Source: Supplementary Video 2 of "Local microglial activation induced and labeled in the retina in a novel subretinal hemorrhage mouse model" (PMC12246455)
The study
The authors model subretinal hemorrhage in adult C57BL/6J mice by injecting the animal's own blood under the retina with a fine glass needle, together with a fluorescent tracer, cholera toxin subunit B coupled to Alexa-555 (CtB-A555). They study how microglia, the resident immune cells, respond.

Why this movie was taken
To follow the tracer in living tissue. A retina removed 24 h after injection was kept perfused and filmed by confocal microscopy at the injection site. The only channel is CtB-A555 (543 nm laser); there is no separate microglia marker. Single panel, Fire colour table. The recording had 81 time points 15 s apart, about 20 min; this file has 40 frames, probably from binning by two. The frames look like a processed change-in-signal (ΔF/F) image, with blue as background and paired bright and dark edges, but this is not stated for the movie. No clock or scale bar is visible.

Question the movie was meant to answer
Does the tracer signal change position or shape over about 20 min, and if so where and how?

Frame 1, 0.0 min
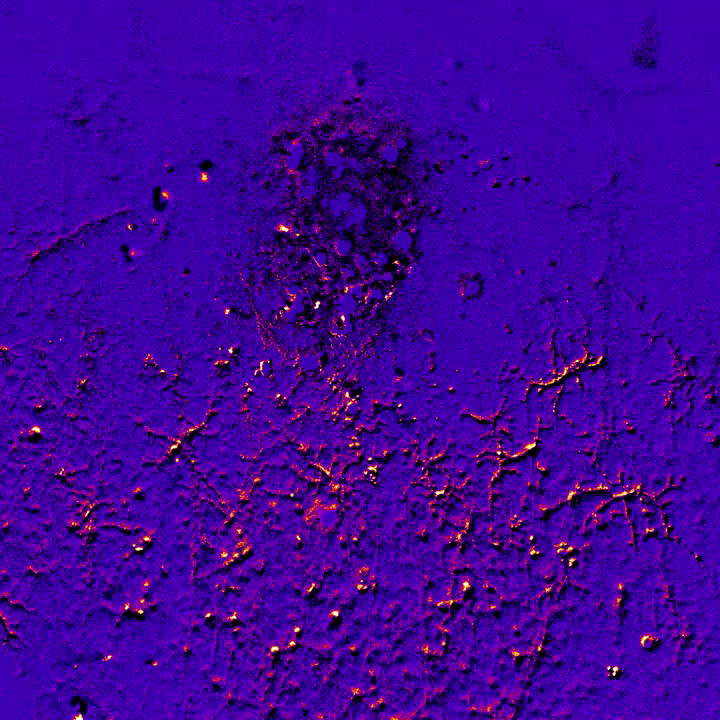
The system is living mouse retina one day after blood and CtB-A555 were placed beneath it. CtB binds the ganglioside GM1 on cell membranes and is usually endocytosed, so the tracer can mark a cell's surface as well as vesicles inside it. Microglia normally stay in place with fine, branched processes that continually sample the surrounding tissue. After injury they typically retract or thicken these processes, migrate and engulf blood and debris. The movie tests whether tracer-bearing structures move or change shape over 20 minutes.

At the start, the tissue is already heterogeneous. A disturbed, granular patch, probably the core of the injection, contains smooth rounded areas that could be tracer-filled cells too bright to register change, or unlabelled spaces. Beside it, tracer outlines several branched cells with thick main processes and side branches, among many compact bodies and puncta. The branched forms fit microglia that have taken up or bound CtB, and the compact ones could be rounded microglia, other phagocytes or tracer-laden debris. Without a microglial marker, neurons and other GM1-bearing cells also remain possible. The paired bright and dark edges may reflect displacement, but in a change-type image they could equally come from tissue drift, so one frame cannot establish cell motility.

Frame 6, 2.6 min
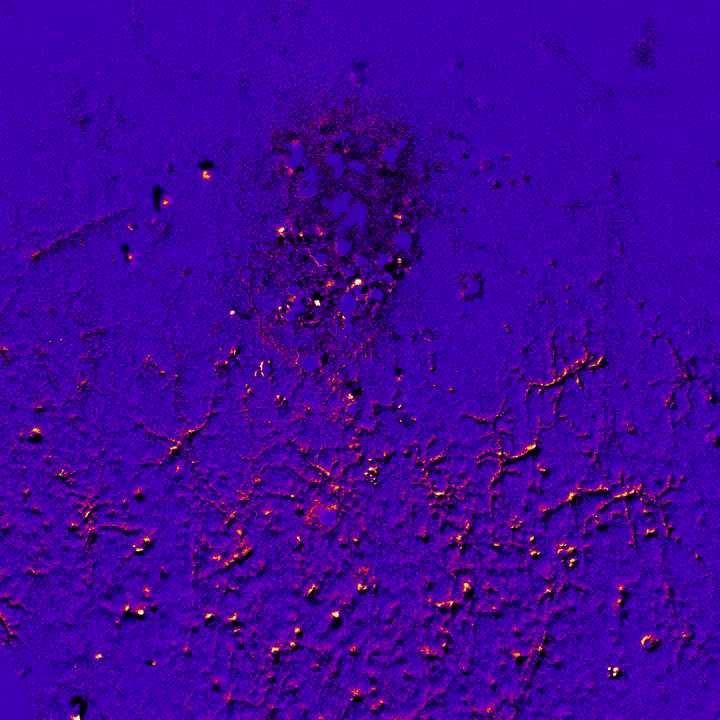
The tracer-bearing branched cells hold their positions and arbor shapes over these 2.6 minutes, with no clear process extension or retraction. If they are microglia, their main branches are stable on this timescale, although fine-tip sampling could escape detection. Their bright and dark edges share one orientation and weaken together across the tissue, which favours slight drift or a focus change over coordinated cell movement.

Small tracer-filled bodies, by contrast, are already travelling. Two move in parallel away from the injection core, one among the branched cells and one beyond them, each covering roughly a tenth of a branched cell's span, while a third slips away from beside a branched cell's body. Nearer the core, one isolated body moves a similar distance on another course and one at the core's lower margin creeps inward, so uniform drift cannot explain them. They could be small phagocytes or tracer-filled vesicles carried inside cells, but loose debris nudged by perfusion is equally plausible. In the lower core one compact spot gradually brightens, and the dark granular core becomes less dark, which could reflect redistribution of tracer or a focus change, so it does not show uptake.

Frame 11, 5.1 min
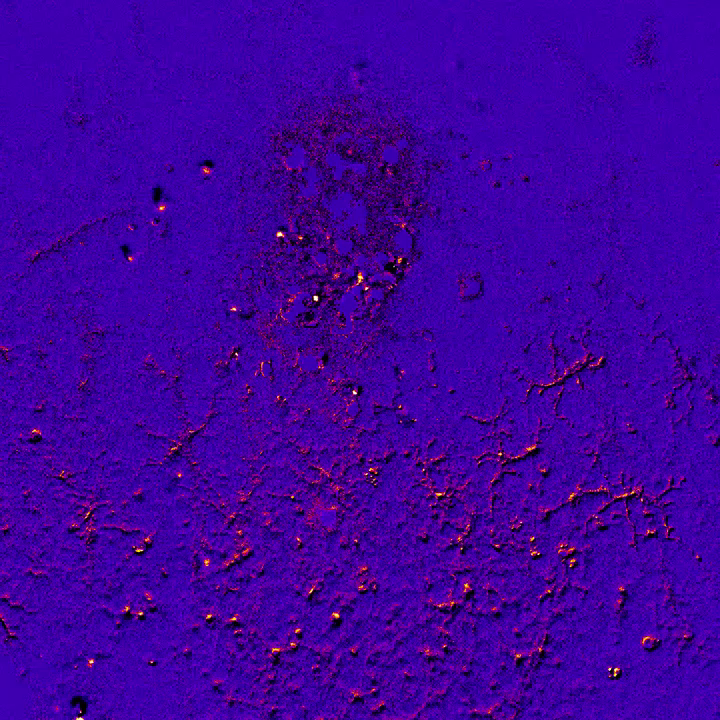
The tracer-bearing branched cells keep the same main arbors, with no clear process growth or retraction. Their edge contrast continues to fade together, as expected if the tissue is drifting toward its position in the reference image, so the fading need not mean tracer loss.

Motion remains local and uncoordinated. In the lower injection core, one compact tracer deposit lengthens by about 3.6 minutes, then becomes a thinner, irregular streak. A phagocyte changing shape or vesicles spreading within it could do this, as could a loose aggregate deforming or leaving focus. Beside the core, one small body moves progressively farther from its fixed dark partner while a neighbour shifts slightly back toward its own. Farther out, the two parallel travellers continue away from the core at much the same pace as before, and the third still moves away from the branched cell beside which it started. These differing directions strengthen the case against drift alone, probably reflecting small mobile cells or intracellular cargo, although perfusion-moved debris remains possible. The core's dark grain continues to lighten, still without demonstrating uptake.

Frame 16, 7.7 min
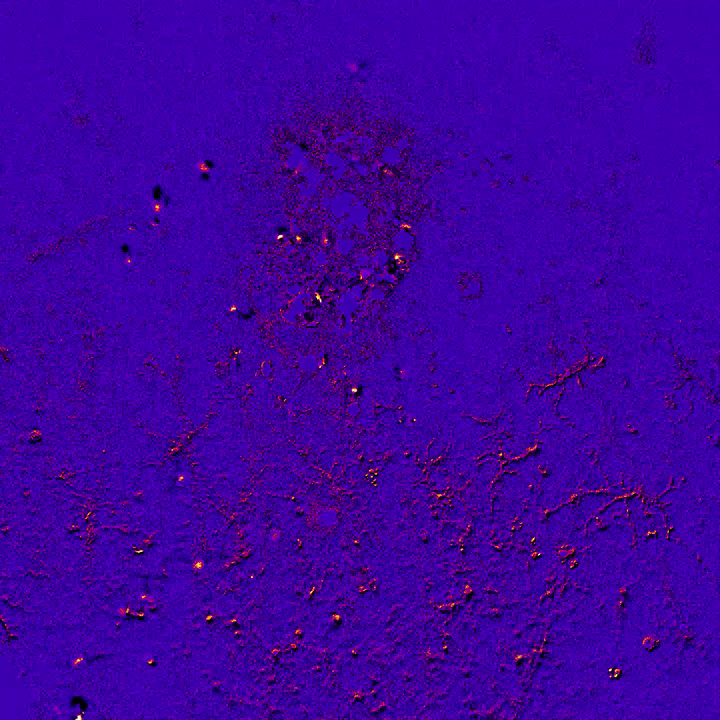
Tracer is being moved within and around the injection core while the branched cells keep their main arbors. Compact deposits here are changing shape on different schedules. The irregular streak noted earlier thins and has mostly faded by 7.7 minutes, whereas a neighbouring compact spot dims, then from about 6.7 minutes stretches into a short bright streak. At the core's lower margin, signal replaces a dark gap at about the same time. Phagocytes reshaping or shuttling CtB-filled endosomes could produce these changes, although aggregates shifting or leaving focus could too.

Motility is clearest outside the core. Among the branched cells, one small body travels steadily farther, fastest near the end, with a dark mark behind it where signal has fallen. A second shifts more modestly and brightens, while beside the core a third changes heading. These unequal paths suggest small motile cells or transported cargo better than drift, but perfusion-moved debris is not excluded. The arbors' edge contrast keeps fading together, without evidence of tracer loss.

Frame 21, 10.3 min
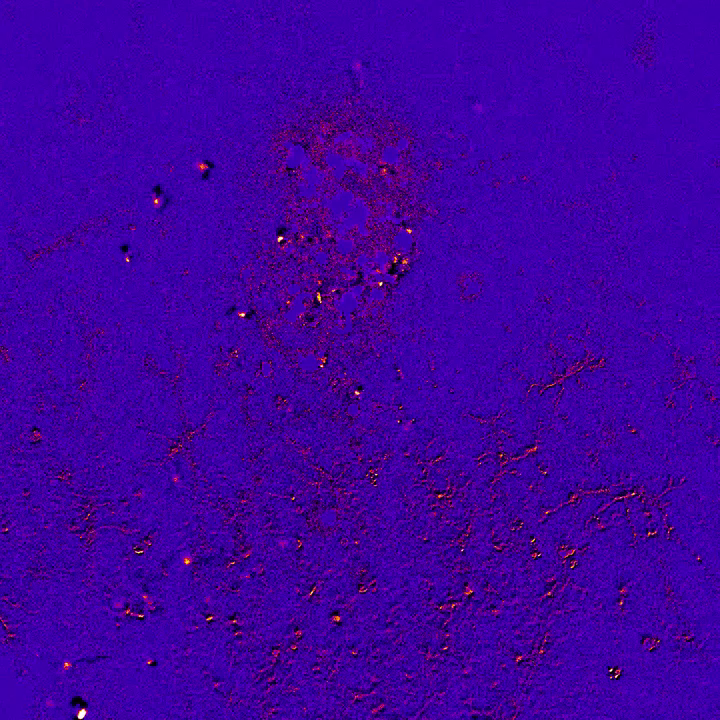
Some tracer-bearing bodies change course while others keep going, as searching cells or shuttled cargo might. At the injection core's lower margin, one body that had edged slightly outward and paused sets off inward from about 8 minutes, covering its longest step so far and leaving a new dark mark where it had been. Farther out, another retreats toward its own dark mark, and a large one distant from the core advances farther into view. Among and beyond the branched cells, two bodies instead keep advancing away from the core in roughly one direction. Opposed courses argue against steady perfusion flow carrying everything, but loose debris rocking in place remains possible.

In the core, a bright deposit on the outer rim breaks into smaller puncta by about 8.7 minutes, while a compact spot appears nearby from about 9.2 minutes. Phagocytes redistributing CtB-filled endosomes could do this, as could aggregates changing focus. The branched cells keep their arbors. The new dark mark suggests that the reference averages several time points, so the arbors' fading edges probably reflect passage near their average position.

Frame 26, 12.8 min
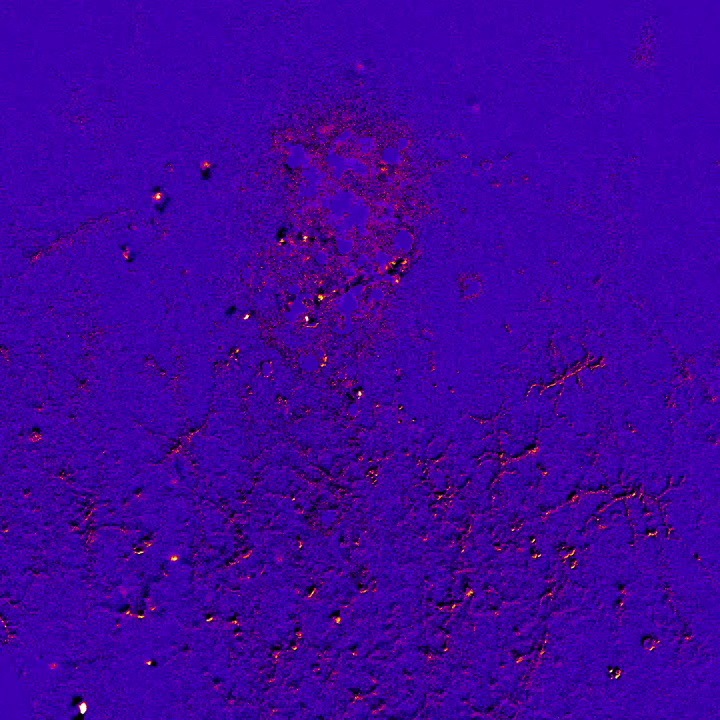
The small tracer-bearing bodies keep moving while the branched cells hold their arbors, but some of that movement now looks shared. Two of the three bodies beside the injection core and the large distant one shift the same way by similar amounts, while the third body beside the core slides more sideways. The arbors do not travel with them. A loose layer rocking over the retina could produce the shared part, so it is weak evidence for searching cells. The two outward travellers still advance in parallel at nearly equal speed, one dimming, and the body at the core's lower margin continues inward, so no single motion explains all of them.

In the lower core, a compact deposit appears from about 11.3 minutes and persists, while a nearby streak condenses and signal on the outer rim fades. Phagocytes shuttling CtB-filled endosomes remain possible, as do aggregates changing focus. The arbors' edges sharpen again together, supporting drift past the average position rather than tracer loss or regrowth.

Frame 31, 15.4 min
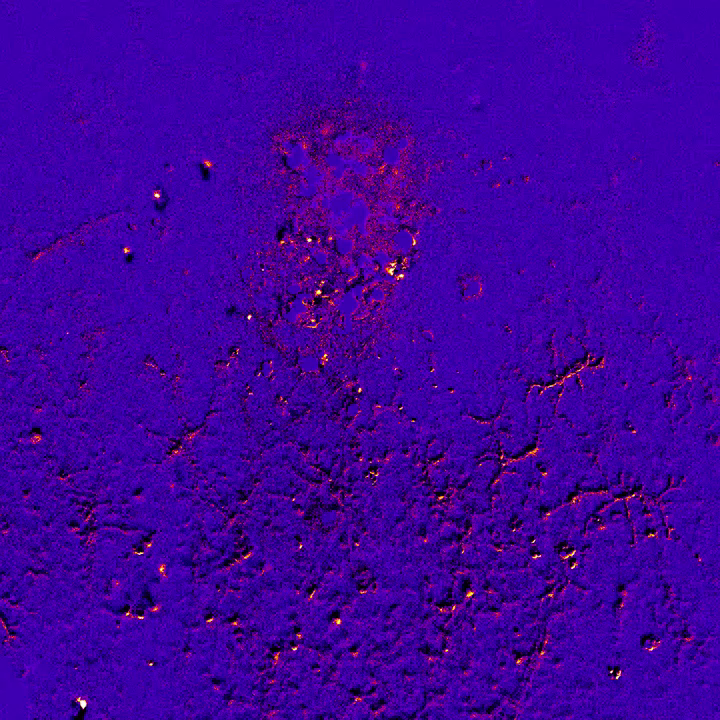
Tracer-bearing structures are still moving independently over a retina whose branched cells keep their main arbors. The bodies beside the injection core and the large distant one have passed further beyond their dark marks, but the arbors' edges, again sharper together, show the opposite polarity. One rigid tissue drift cannot explain both, although a loose layer sliding over the retina could.

Among the branched cells, the clearest traveller reaches a sharp bend near 15 minutes and turns to head more directly away from the core, dimming slightly and elongating as it does so. The second traveller fades from view by about 14.4 minutes. A small migrating phagocyte changing shape would fit the first, as would cargo carried along a curved, unseen process; such a turn beside stationary neighbours fits passive flow less well. Leaving focus could explain the second one's disappearance.

In the core, signal replaces much of the dark area on the lower outer rim from about 13.8 minutes and persists, whereas the nearby compact deposit loses its distinct shape. A bright body just below the core holds its brightness. Phagocytes redistributing CtB-filled endosomes remain possible, but neighbouring gains and losses could equally reflect shifting aggregates, so uptake is still unproven.

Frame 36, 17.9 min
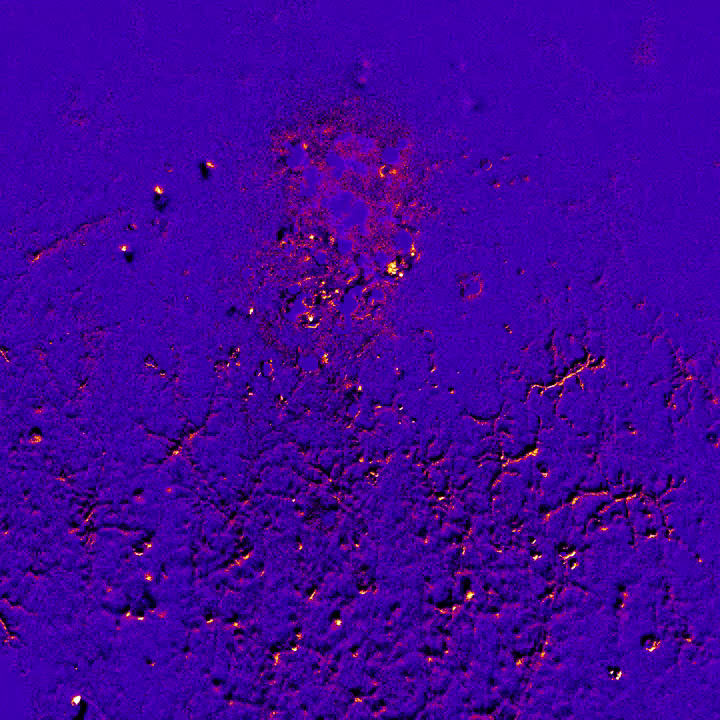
The tracer-bearing bodies continue to move while the branched cells keep their main arbors. The three bodies beside the injection core no longer move in parallel: they shift in slightly different directions, each farther from its dark mark. That weakens a loose layer sliding as one sheet, although separately rocking debris still fits. Among the branched cells, the clearest traveller advances away from the core, then turns more sideways and is more compact by 17.9 minutes. A small phagocyte reshaping as it migrates would explain this, as would transported cargo. A fainter body nearby creeps outward too, well away from where the second traveller disappeared, so it is probably a separate body. The one that left a branched cell's side early on, dim in recent minutes, brightens near 16.4 minutes and fades again while still moving, as expected of a body passing through focus.

In the lower core, a compact deposit brightens inside a curved rim by 15.9 minutes and persists, while a crescent of signal forms beside a smooth rounded area higher up from about 16.9 minutes. Phagocytes moving CtB-filled endosomes along their margins could produce both, but so could shifting aggregates.

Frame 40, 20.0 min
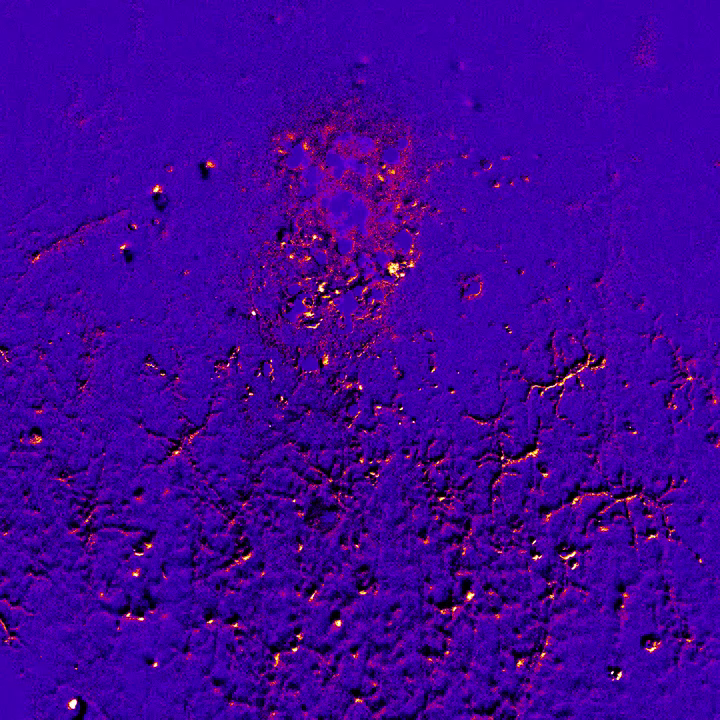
The injection core is still redistributing tracer as the movie ends, while the branched cells keep their arbors. In the lower core, the compact deposit inside the curved rim breaks up from about 19.0 minutes and largely fades, leaving the rim, while a neighbouring deposit brightens by 20.0 minutes. Higher up, the crescent breaks into puncta, so it was short-lived. Phagocytes moving CtB-filled endosomes could do this, but so could aggregates shifting or leaving focus.

Among the branched cells, the clearest traveller continues sideways, whereas the three bodies beside the core barely move. The body at the core's lower margin creeps inward, and the one at the tissue's edge shifts slightly outward. These unequal movements probably include small motile cells or carried cargo. The arbors' edges strengthen together, again favouring drift.

Over 20 minutes, then, tracer does change position and shape locally, mainly in the core and in small bodies, without visible arbor remodelling. Microglial identity and uptake remain unproven.

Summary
One day after subretinal injection of blood and CtB-A555, the living retina holds tracer in a granular injection core, branched cells and small compact bodies. CtB binds GM1 on membranes and is usually endocytosed, so signal can mark cell surfaces or internal vesicles. The branched cells, possibly microglia, keep their main arbors from 0 to 20.0 min: the outlines match at start and end after a common shift of about a twentieth of an arbor's width. Their edges fade together until about 10 min, then return with reversed polarity, as expected from slow tissue drift past the time-averaged reference.

Small bodies behave differently. One among the branched cells travels from the first minutes to 20.0 min, ending about an arbor's width away after a sharp bend near 15 min. Another moves in parallel until it fades near 14 min, and a third slowly leaves a branched cell's side. One at the core's lower margin creeps inward, with a brief retreat near 6 min. Of three beside the core, two move out and turn back at about 6–9 min, while the third keeps one main course with sideways turns; all have slowed by the end. In the core, deposits stretch, break up and appear over minutes, most strongly after 13.8 min. Phagocytes moving or carrying CtB-filled vesicles could explain this, as could loose aggregates shifting or leaving focus.

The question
The movie answers partly. Tracer signal does change position and shape, locally. Position changes most clearly in the travellers, which move away from the core (0, 5.1, 10.3, 15.4 and 20.0 min for the longest), and in the body creeping into the core's lower margin. Shape and distribution change mainly in the lower core and its outer rim, comparing 5.1 and 10.3 with 15.4 and 20.0 min. The branched arbors show no clear remodelling. Drift alone cannot produce these differing paths. The frames do not show whether the moving structures are microglia, vesicles or debris, and change-type processing without a scale prevents measurement of absolute speed or amount.

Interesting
1. The core turns steadily from mostly darker than the reference to brighter over 20 minutes, while the rim of a large round cell among the branched cells dims just as steadily and the unlabelled background stays flat. A global change in gain cannot do both. Tracer may be shifting between cells, but a slow focus change across tilted tissue is equally plausible (low confidence). Raw z-stacks with a drift-stable reference dye would test it.

2. Several small bodies keep travelling while neighbouring arbors stay put, and another moves into the core. They could be motile phagocytes or cargo within unseen processes (high confidence in the independent motion, low in its cause). In other retinal explants, microglia showed no overt migration over about 8 minutes even when stimulated with ATP (PMC3026789), so travelling microglia would be a notable response to injury. Imaging Cx3cr1-GFP retina with a membrane or nuclear dye would separate these, and stopping perfusion or fixing the tissue would test for passive debris.

3. Smooth rounded areas in the core barely register change while tracer is redistributed around them. They enlarge as the core brightens, whereas the smooth centre of the dimming round cell shrinks. That fits bodies so full of tracer that they saturate the image, better than unlabelled cells such as erythrocytes (moderate confidence). In this paper's other movie, CtB-A555 packs the body of an Iba1-positive cell, so tracer-filled phagocytes are plausible, though not identified here. Unprocessed intensity would confirm saturation, and phagocyte (CD68) and erythrocyte (Ter119) staining could identify the bodies.

